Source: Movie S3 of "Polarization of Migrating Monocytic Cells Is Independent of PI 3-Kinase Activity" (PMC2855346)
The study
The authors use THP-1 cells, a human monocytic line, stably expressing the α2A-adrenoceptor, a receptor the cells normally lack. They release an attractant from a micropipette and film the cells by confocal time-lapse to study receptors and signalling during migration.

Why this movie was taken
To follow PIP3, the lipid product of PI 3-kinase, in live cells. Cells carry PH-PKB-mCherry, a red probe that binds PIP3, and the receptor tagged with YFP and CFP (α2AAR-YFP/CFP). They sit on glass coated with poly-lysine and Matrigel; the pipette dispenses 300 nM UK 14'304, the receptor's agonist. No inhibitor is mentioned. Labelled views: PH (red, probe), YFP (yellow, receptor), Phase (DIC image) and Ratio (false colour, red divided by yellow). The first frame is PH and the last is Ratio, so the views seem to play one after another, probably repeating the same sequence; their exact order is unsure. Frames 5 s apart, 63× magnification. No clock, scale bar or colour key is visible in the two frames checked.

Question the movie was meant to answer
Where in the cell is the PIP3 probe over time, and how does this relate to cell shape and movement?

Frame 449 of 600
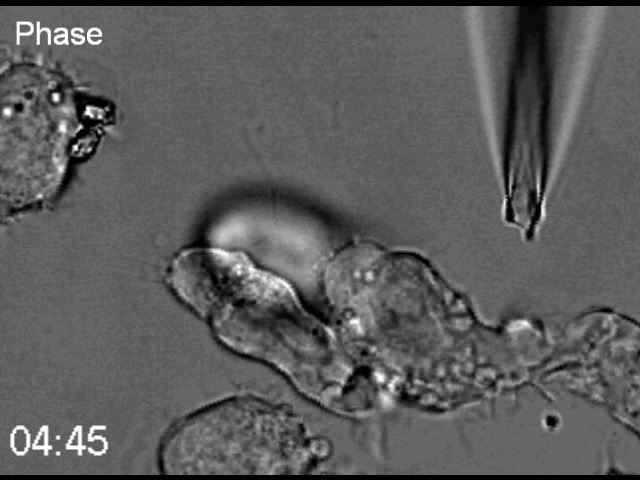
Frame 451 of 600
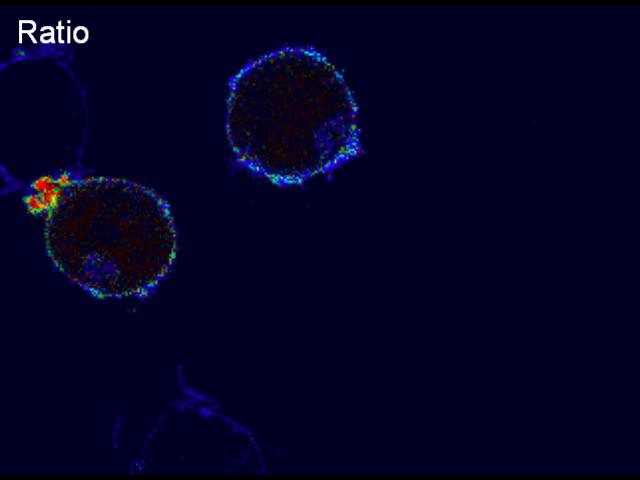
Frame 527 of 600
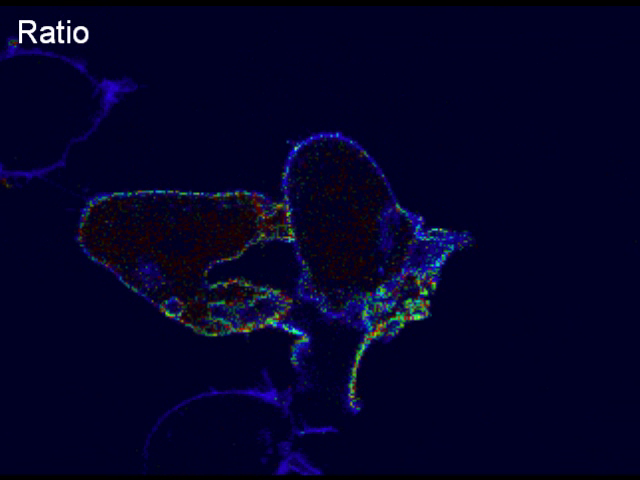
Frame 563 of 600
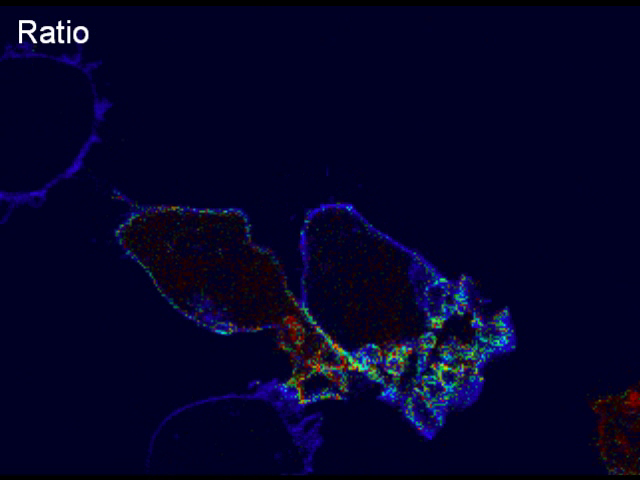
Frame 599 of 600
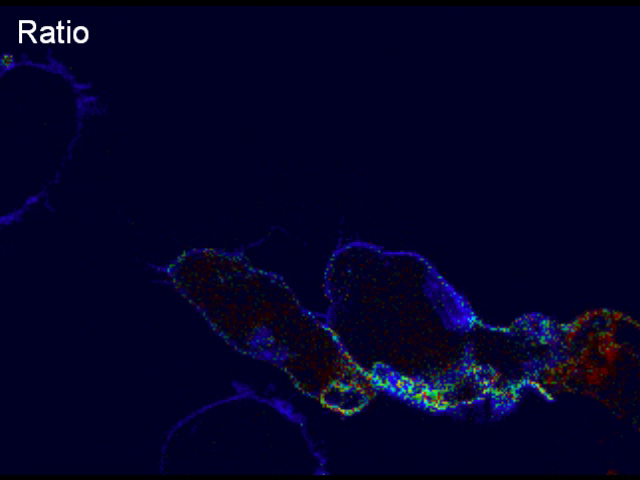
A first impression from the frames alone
The spreading lamella margin looks PIP3-poor while the ruffles behind it are PIP3-rich. In the ratio view, a thin arc lying beyond the leading cell's ruffles at about 02:00 has a low PH-PKB/receptor ratio. Another curved strip at about 03:05 is also low, while ruffles and rings just behind it are high. Both positions fit the faint lamella arc in the transmitted view at matching times. The steep fold at about 02:25 has a clearly higher ratio. The front may therefore contain two membrane domains: a flat, substrate-hugging lamella with little PIP3, and dorsal ruffles or cups that hold most of it. PIP3 would then mark ruffling and fluid uptake more than edge advance, which the background does not separate. Low probe signal at the edge of the optical section is the main caution.

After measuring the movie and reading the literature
PIP3-poor lamella margin is probably a sectioning effect
In one migrating monocytic cell the front edge looked nearly empty of the signalling lipid PIP3 only as it first came into the thin optical slice and carried an intermediate amount five seconds later, while the flat lamella itself gave no fluorescence at all, so its PIP3 was not measured.

The claim needs two tests that cannot be run here: a basal or TIRF view of the flat lamella, and raw red counts. The cause below is therefore inferred, from one leading cell and two episodes.

A migrating monocytic cell spreads a thin lamella and throws up ruffles and cups behind it. The first reader saw an outer arc with little PIP3 probe relative to receptor and proposed a flat PIP3-poor lamella in front of PIP3-rich ruffles.

The low arc exists, briefly. At 115 s its ratio is 0.14, against 0.49 in ruffles and 0.28 at the rear. Five seconds later it is 0.38, then 0.30 and 0.37, and as it folds inward 0.50 and 0.61. It is below the rear at 1 of 3 time points but below the ruffles at 3 of 3. The hook at 185 s goes from 0.29 to 0.48. Rings behind reach 0.73-0.80.

Overlay on transmitted light shows the geometry. The lamella margin is detectable in transmitted light before and after the fluorescent arc, at 5 of 5 time points, with essentially no receptor signal at 5 of 5 and no probe signal. I infer that the section lies above the flat lamella and that the arc is membrane lifting off and folding back.

Most of the deep low fits membrane crossing the section. In the leading front, 14 of 19 new pieces rise by the next frame, including all 9 that begin at 0.18 or lower, although regression to the mean contributes. Membrane about to leave the section is also low, at 18 of 21 time points in S6 and 9 of 11 in S3, and the entry deficit persists under wortmannin, 18 of 21.

Several results count against this. Brightness matching still leaves the 115 s arc with about half the expected probe, and new front membrane is low at 11 of 13 time points. The inert dye DiD shows no entry deficit, 6 of 13. Simulated clipping reproduces only part. In the wortmannin movie the probe is cytosolic, so thin protrusions may look low for another reason. A real short PIP3 lag remains possible.

The source paper reports only front against rear. That PIP3 concentrates in ruffles and macropinocytic cups, and that ruffling continues without PI3K activity, is known.

Verdict: a real display pattern in one cell, probably mainly a sectioning and low-signal artefact. Ruffle and ring enrichment is known biology; the flat-lamella claim is untested.

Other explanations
A. Real delay: new margin is low in PIP3 and gains it as it lifts and folds. For: residual after brightness matching; entry deficit in PH movies (11 of 13, 18 of 25) but not with DiD (6 of 13); 0.61 at 140 s. Against: exit deficit of similar size (18 of 21 in S6); deficit also under wortmannin (18 of 21, confounded by cytosolic probe); arc sequence 0.38, 0.30, 0.37 is not a steady rise. About 0.20.
B. Stable PIP3-poor flat lamella (first reader). For: arc stays below ruffles at 3 of 3 time points. Against: the measured arc is lifting membrane, at or above the rear at 2 of 3; flat margin has no signal at 5 of 5. Untested; about 0.07.
C. Axial offset between red and yellow. For: would lower red at entry. Against: a simple offset predicts opposite effects at entry and exit when membrane crosses the slice in one direction, and both are low; DiD shows no entry deficit. No stack. About 0.05 as main cause.

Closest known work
Nearest: PMC8355319 (opened), lattice light-sheet of macrophages with a membrane marker and AktPH. Same: PI3K product concentrates in ruffles and macropinosome-forming regions, some ruffles lose probe and recede, inhibition has little effect on ruffling. Differs: volumes, no attractant gradient; the passages read do not describe a PIP3-poor lamella margin.
PMC5813501 (opened): review; intense PIP3 patches organise macropinocytic cups. Same as the bright rings.
PMC5929533 (opened): AKT-PH at the leading edge of ruffling macrophages, scored as one region in the passages read.
PMC5154761 and PMC4310286: abstracts/openings only.
Left as new: nothing established; only the untested possibility that fresh margin lags behind ruffles in PIP3.

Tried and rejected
Misalignment of views: rejected. YFP saturation: none in measured regions. Brightness as the whole explanation: insufficient. Simulated clipping in S6: only modest extra deficit. Pooled new-versus-persisting test suggested almost no deficit in S6; frame-by-frame matching found one at 18 of 25, so my earlier statement that S6 lacks it is withdrawn. Event counts over whole movies rise in 25 of 39 (S3), 37 of 58 (S6) and 31 of 49 (S2, though its median falls): they do not separate probe from optics. A first transmitted-light contrast measure (SD in a band) failed at 140 s (arc 3.48, background 5.44); line profiles along the arc replaced it and detect it at 5 of 5. S2 and S7 are imperfect controls: mixed staining, cytosolic probe.

